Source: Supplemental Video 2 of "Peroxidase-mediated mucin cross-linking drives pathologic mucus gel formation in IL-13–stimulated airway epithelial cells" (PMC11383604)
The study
The authors grow primary human airway (tracheal) epithelial cells from organ donors at air-liquid interface and use a magnetic microwire rheometer to measure, in place, the mechanical properties of the mucus the cells secrete, with and without IL-13.

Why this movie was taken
It is the representative creep compliance test on one control (no IL-13) culture. Single bright-field panel, no fluorescent marker; 20x objective, 37°C. The dark horizontal bar is one end of the magnetic microwire (about 25 µm in diameter, 5.3 mm long), laid on the mucus gel above the cells. Cilia beating was temporarily inhibited with cinnamaldehyde. Coil current 0.6 A (about 110 nN) pulls the wire along its axis: by the protocol, force on for 10 s, off for 20 s, applied twice over 1 min, one image every 500 ms. No clock or scale bar is visible in the first and last frames. The legend says a dashed bar marks the initial wire position; it is not visible in those two frames.

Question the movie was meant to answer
How does a microwire on control mucus move while a constant magnetic force is applied, and what does it do once the force is removed?

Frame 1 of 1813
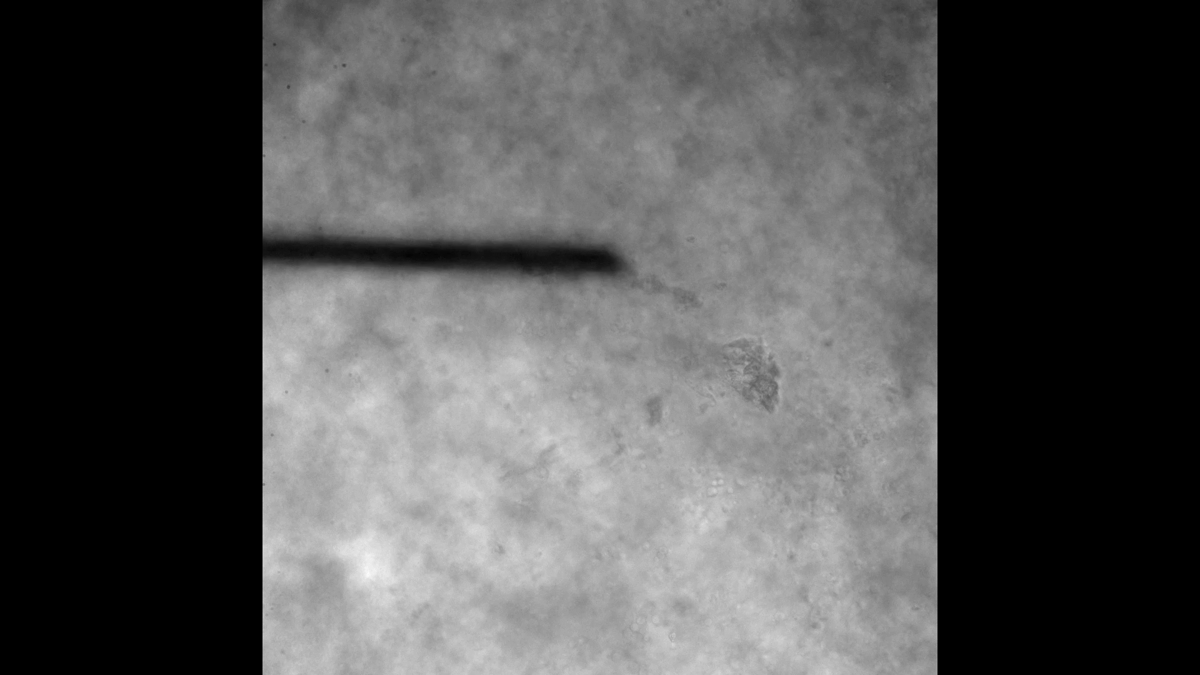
A human tracheal epithelium is carrying its own mucus gel, and the gel is the material under test. In such cultures, secretory cells release mucins, mainly MUC5B and, especially under IL-13, MUC5AC. These polymers take up water and form a tangled, partly crosslinked network above the cilia. Ciliated cells normally beat in the thin periciliary layer and push this gel along, which works only if the gel is elastic enough to move as a sheet yet can still flow. Cinnamaldehyde has paused the beating here so that ciliary transport does not add to the magnetic pull.

The wire will shear the mucus along its axis. Stretching of the mucin network should give displacement that is recovered when the force stops, whereas slippage of entanglements and flow should give displacement that is not.

The gel appears to be at its starting state, with the wire lying straight on it and its free end in view, though one frame cannot show whether force is on or cilia are still. The mucus itself is nearly transparent, and the mottled background is probably the epithelium, largely out of focus. The granular clumps beyond the tip may be condensed mucus or shed cells; if they are attached to the gel, their movement could report how far the strain spreads.

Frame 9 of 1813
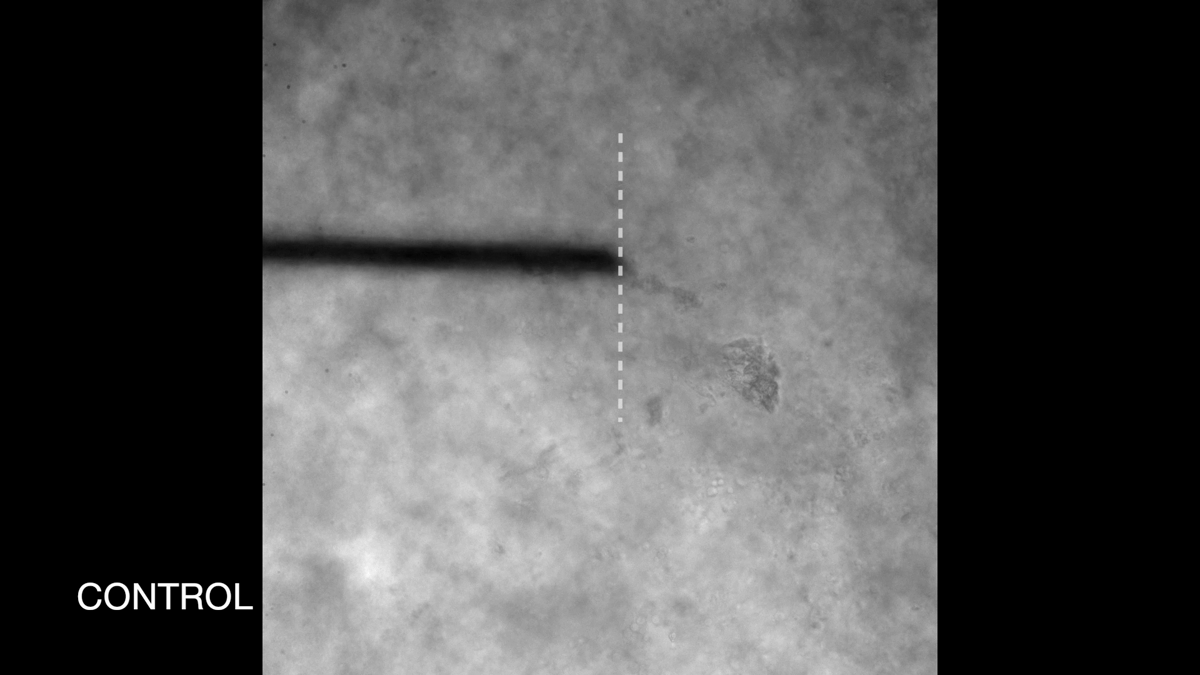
The mucus gel has not visibly deformed: the wire's tip still sits at the newly drawn dashed line marking its starting position, and the clumps beyond it have kept their spacing from the tip and from the epithelial mottling behind. This is the zero-strain reference for the creep test, and any later gap between tip and line will measure how far the mucin network has stretched or flowed along the wire's axis.

The stillness says little yet about stiffness or cilia. About 120 images taken over 1 min appear to be spread across 1,813 video frames, so these nine may all repeat a single image. The gel is therefore probably unloaded or not yet sampled again, rather than resisting a pull.

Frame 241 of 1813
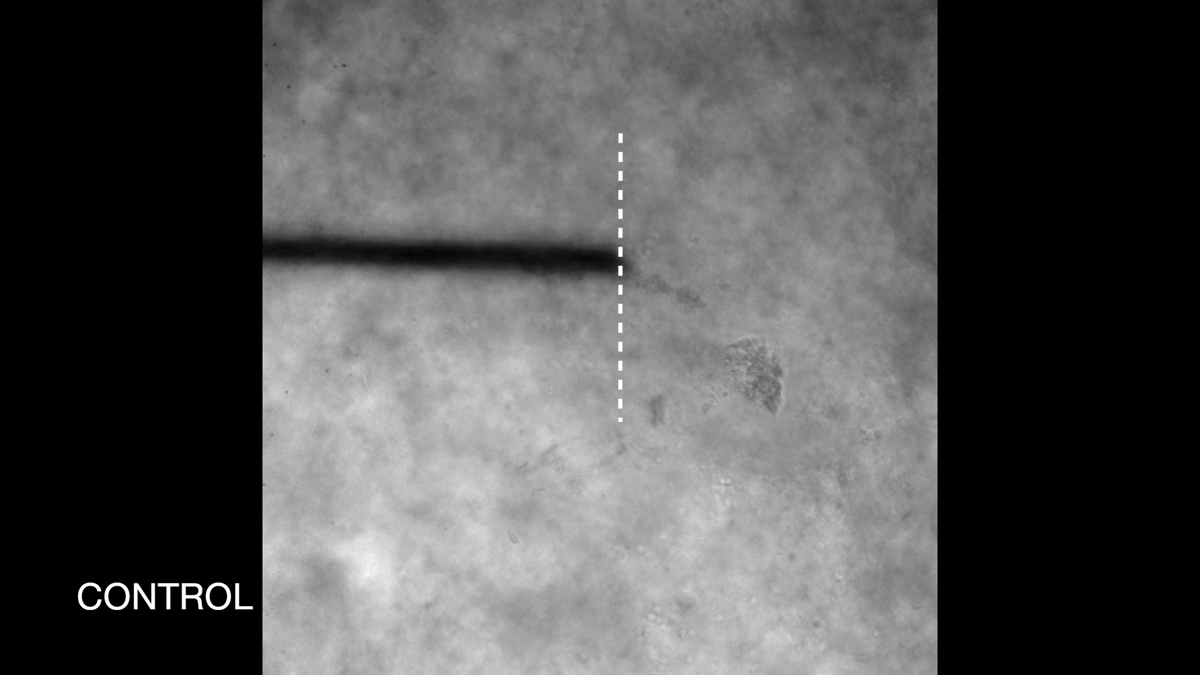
The mucus has shown at most a very small forward displacement: the wire's tip now reaches just past its reference line, by a fraction of its own width, while the broad mottling of the epithelium behind stays in place. The clumps beyond the tip have edged the same way by a similarly small amount, as if wire and gel were shifting together rather than the wire sliding through the mucins. There is no abrupt jump of the kind that sudden elastic stretching would give.

If the video spreads the minute evenly, this interval contains about 15 separate images, so repeated images no longer explain the near-stillness. The gel is probably not yet loaded and drifting slowly, from settling, residual ciliary motion or fluid flow; slow creep of a stiff gel under force is the alternative. Fine detail has also changed with a slight change of focus, which limits how precisely so small a shift can be read.

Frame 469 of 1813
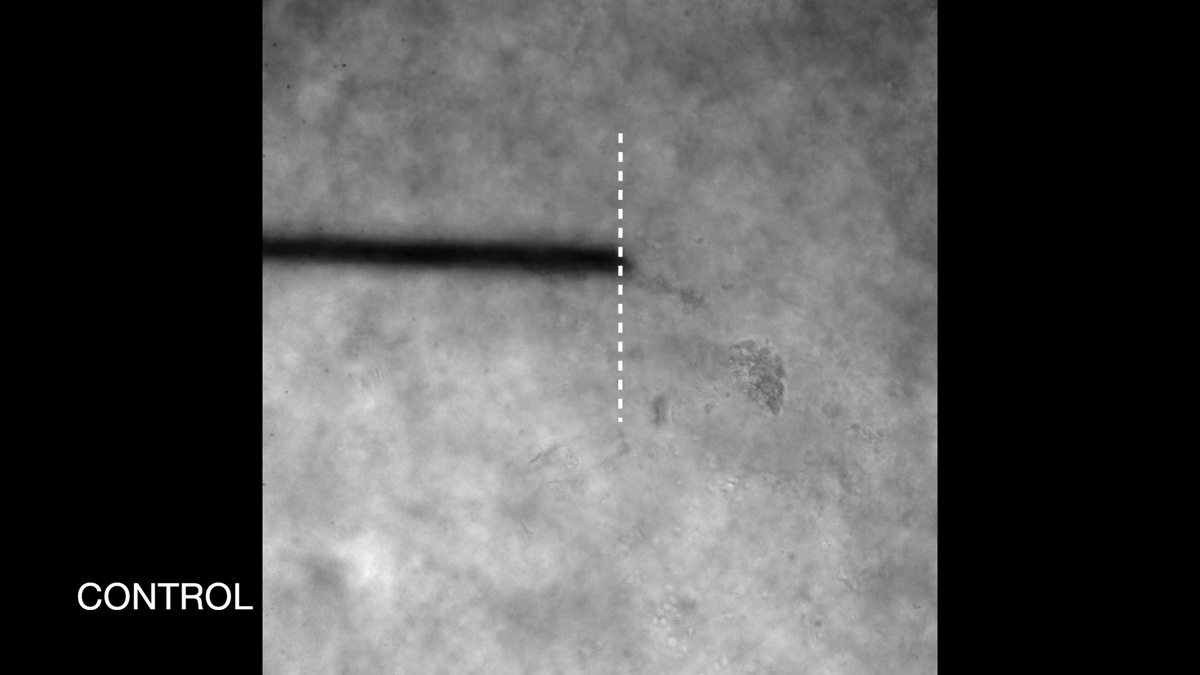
The mucus is still creeping very slowly in the same direction, with neither a jump nor a recoil. The wire's tip has gained only about a tenth of its own width past the reference line, and the clumps beyond it have moved by a similar or slightly larger amount, while the broad mottling of the epithelium stays put.

This pattern favours slow drift of the gel as a sheet over deformation by the wire. Strain imposed by the wire should fade with distance, yet some fine flecks well away from it appear to have shifted at least as far, though changing focus makes them hard to follow. If playback is even and force began at the start, the first 10 s pull would already have ended, and a loaded mucin network would probably have shown some spring-back. The magnetic force has therefore probably not yet been applied, with the drift coming from incompletely stopped cilia, settling or fluid flow; very slow viscous creep under load is not excluded.

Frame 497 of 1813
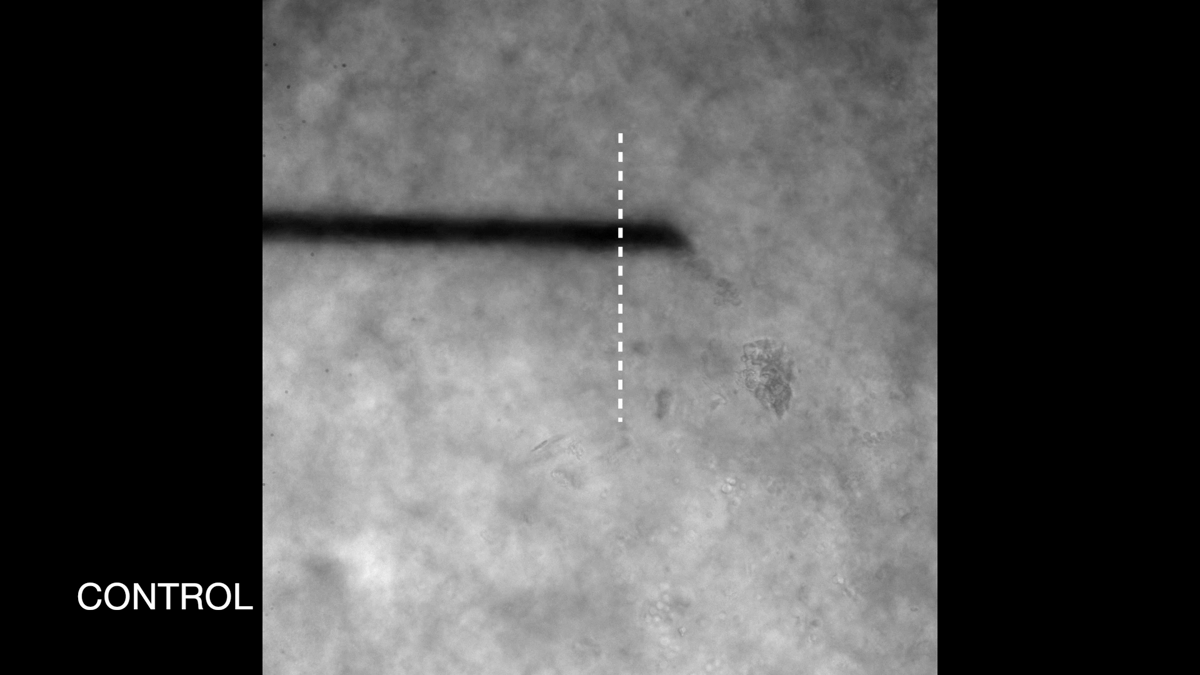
The mucus gel is now being loaded and is shearing: the wire's tip has advanced about 1.8 wire diameters, roughly 45 µm, in about 1 s if playback is even, far faster than the earlier drift. This supports the view that the magnetic force had not yet been applied.

The strain fades with distance, as expected for a network dragged by the wire. The small clump just beyond the tip moved about two-thirds as far as the tip, the large clump about a sixth as far, and the epithelial mottling stayed put. The small clump is the far end of a strand that reaches to the tip. The strand has swung more crosswise with little shortening, so the nearby mucins appear coupled to the wire and sheared beside it, although some local slip is possible.

The wire also shifted sideways by under one diameter without obvious rotation, probably because of a slightly off-axis pull or uneven gel resistance. The second half of the advance was only slightly shorter than the first, so rapid stretching of the network cannot yet be separated from viscous flow; recoil after release will be the test.

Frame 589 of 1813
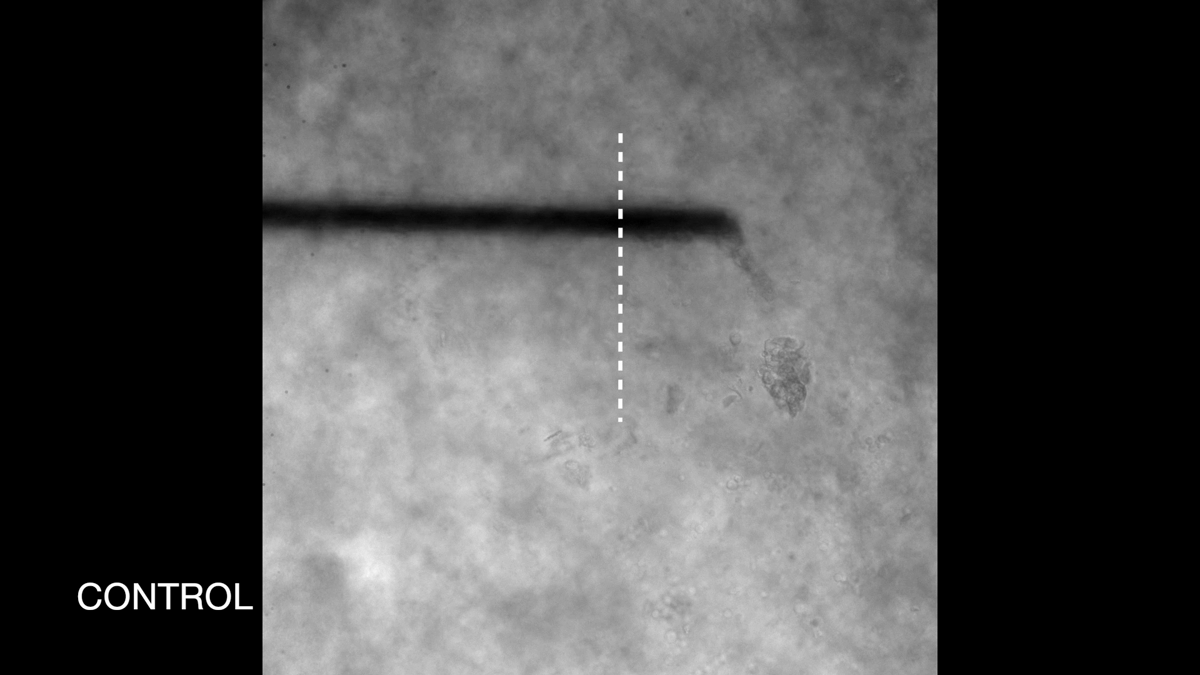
The mucus gel is still yielding under load, but its creep is slowing. The wire's tip has advanced about another 1.7 wire diameters, roughly 42 µm in about 3 s if playback is even, and its speed fell steadily to about a quarter of the pull's opening speed. A simple viscous liquid under constant force would keep flowing at one rate, so the slowing suggests that stretched mucins are taking up more of the load. The remaining motion could be delayed elastic stretching or slow slippage of entanglements; only release will separate them.

Strain continues to spread outward and fade: the large clump has moved about half a diameter, close to a third as far as the tip, and a smaller clump farther from the wire about a fifth as far, while the epithelial mottling stays put. The strand at the tip has swung further crosswise with little change in length, again showing shear beside the wire. Slight sideways drift continues.

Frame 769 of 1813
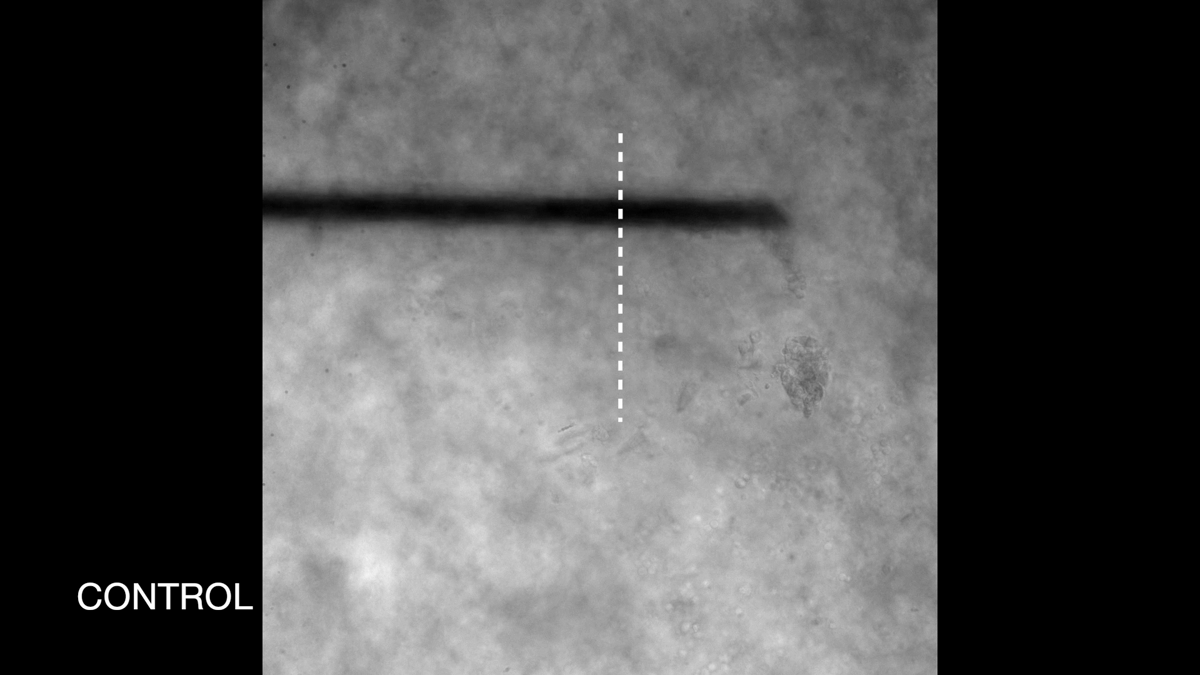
The mucus gel is still creeping forward under load, more slowly than before and with no recoil. The wire's tip has advanced about another 1.6 diameters, roughly 41 µm in 6 s if playback is even, with the second half only about a fifth slower than the first. It now sits a little over five diameters past its reference line, and this pull has moved it about 129 µm. The early slowing suggests that stretched mucins are carrying much of the pull. The speed, however, has almost levelled off near 6 µm per second, which points to entanglements slipping past one another, with delayed stretching still possible.

The farther gel is being drawn along: the large clump moved about a third as far as the tip and a smaller clump about a fifth, shares slightly larger than before, while the epithelial mottling stayed put. Deformation is thus probably still spreading through a connected network, with slow background drift adding a little. The strand by the tip lags and swings more crosswise, showing shear beside the wire. About 9 to 10 s into the pull, release should be near.

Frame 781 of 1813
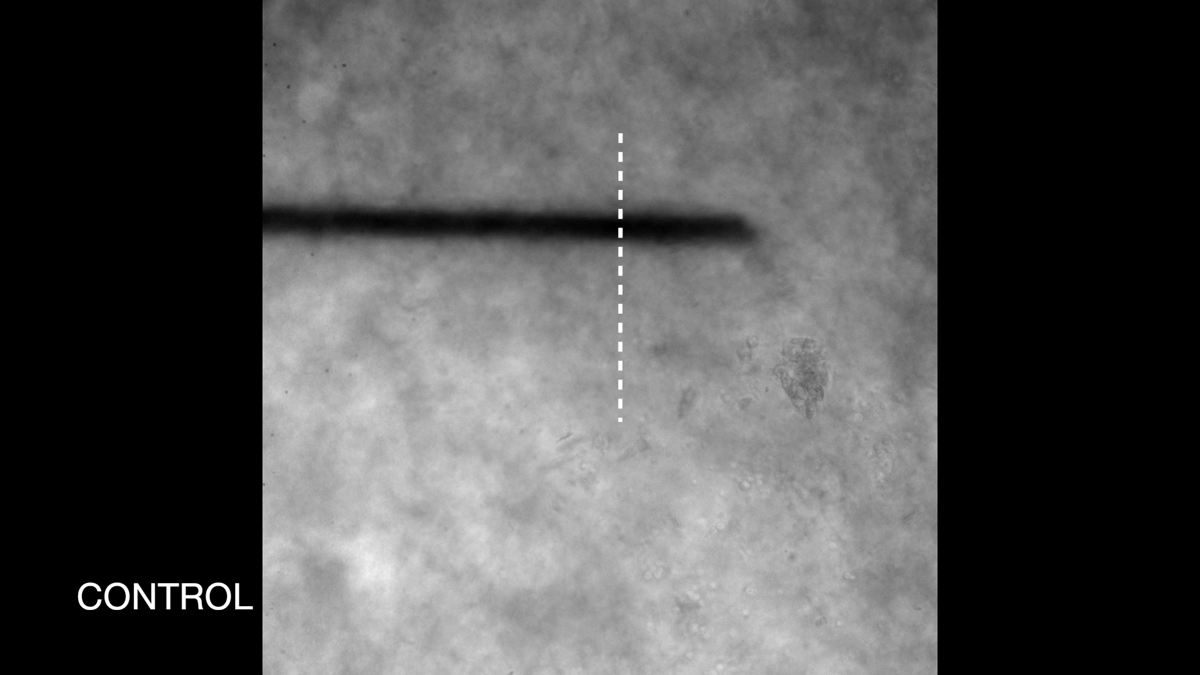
The mucus gel is now springing back: the wire's tip has retreated about 1.1 diameters, roughly 27 µm, within one 0.5 s imaging step. This sudden reversal comes about 10 s after the pull began, as expected if the magnet has just switched off. A microscopic wire in mucus has almost no inertia, so stretched mucins returning toward their relaxed shape are probably dragging it back. Pure viscous flow would simply have stopped, so the gel stored elastic energy.

So far only about a fifth of the displacement has been recovered, too early to call the rest permanent. The large clump has not yet moved back, while the tip-side strand has swung back partway and blurred. Recovery thus appears to begin beside the wire, with farther gel lagging. The whole visible wire also shifted sideways about half a diameter, probably as off-axis stress relaxed; the strand's blur suggests some vertical movement, though refocusing could contribute.

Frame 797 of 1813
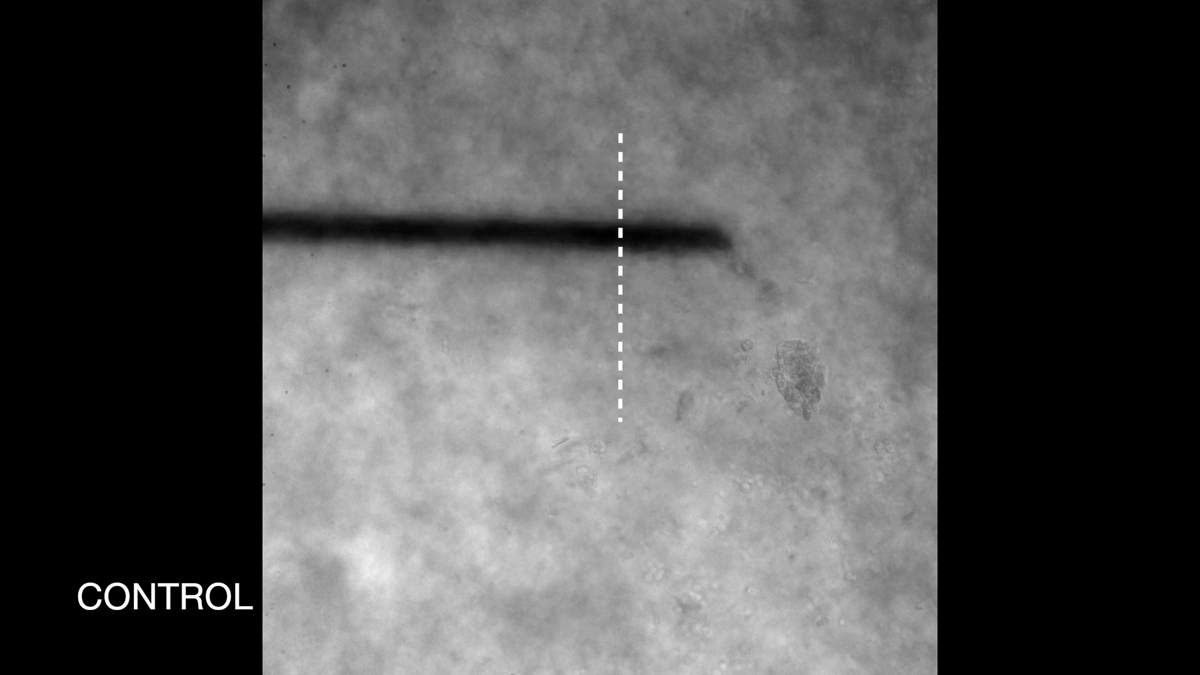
The mucus gel is still recoiling, now more slowly. The wire's tip has retreated roughly another three-quarters of a diameter, about 20 µm in 0.5 s, compared with about 27 µm in the previous imaging step. More than a third of the forward displacement has now been recovered. A purely elastic network would have returned almost at once, so the stretched mucins are probably retracting against drag from the fluid they hold and from entanglements that rearranged during the pull.

The farther gel has joined the return: the large clump moved back about a sixth as far as the tip, while the epithelial mottling stayed put. This supports a connected network recovering, with strain fading away from the wire. The strand by the tip has come back into view and its far end lags behind the tip. The wire also moved another quarter of a diameter sideways, consistent with continued off-axis relaxation. The tip remains well beyond its reference line, so the permanent share is still unknown.

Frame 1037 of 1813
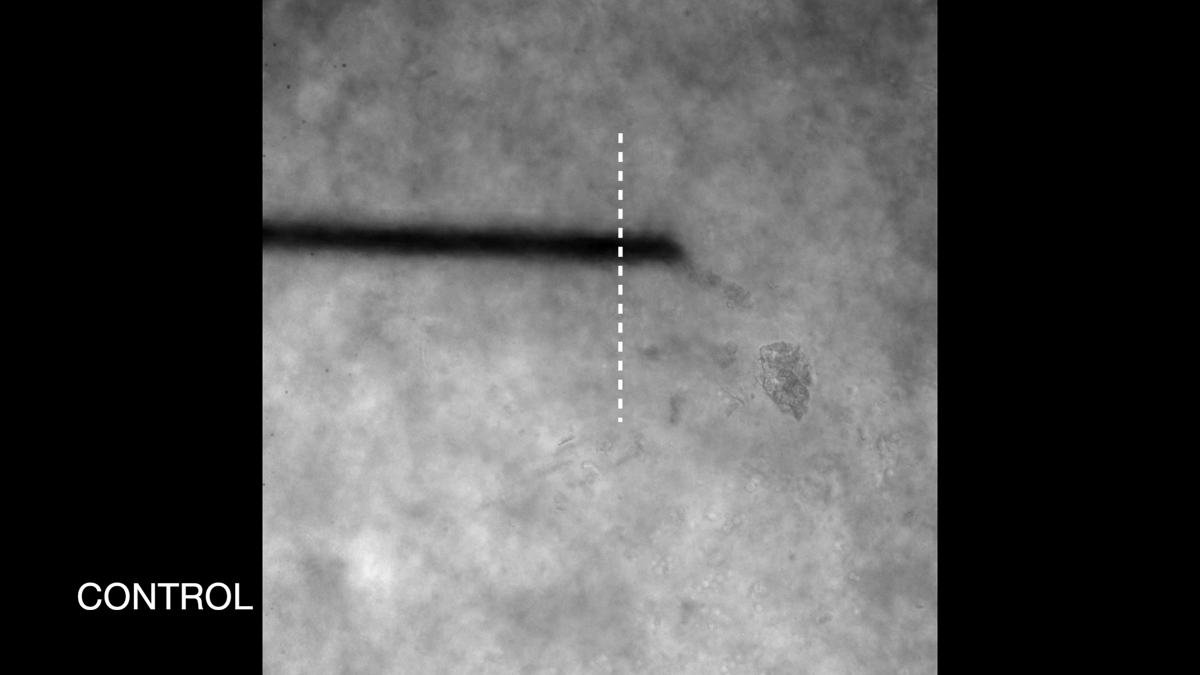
The mucus gel is still recovering, but its recoil is fading toward a plateau that falls short of the start. The wire's tip has retreated about another 1.5 diameters, roughly 38 µm in 8 s if playback is even. About two-thirds of this came in the first third of the interval, and only a few micrometres in the last third. About two-thirds of the forward displacement has now been recovered, leaving the tip nearly two diameters past its reference line.

The fast snap followed by a long tail suggests that stretched mucins first pulled back, then relaxed more slowly against fluid drag and rearranging entanglements. The remainder probably includes flow or broken contacts, plus some forward drift of the gel, but recovery has not stopped.

The large clump returned about a quarter as far as the tip, a larger share than before, so the farther gel is catching up. The tip-side strand has swung back toward the wire's axis as its far end lagged behind the tip.

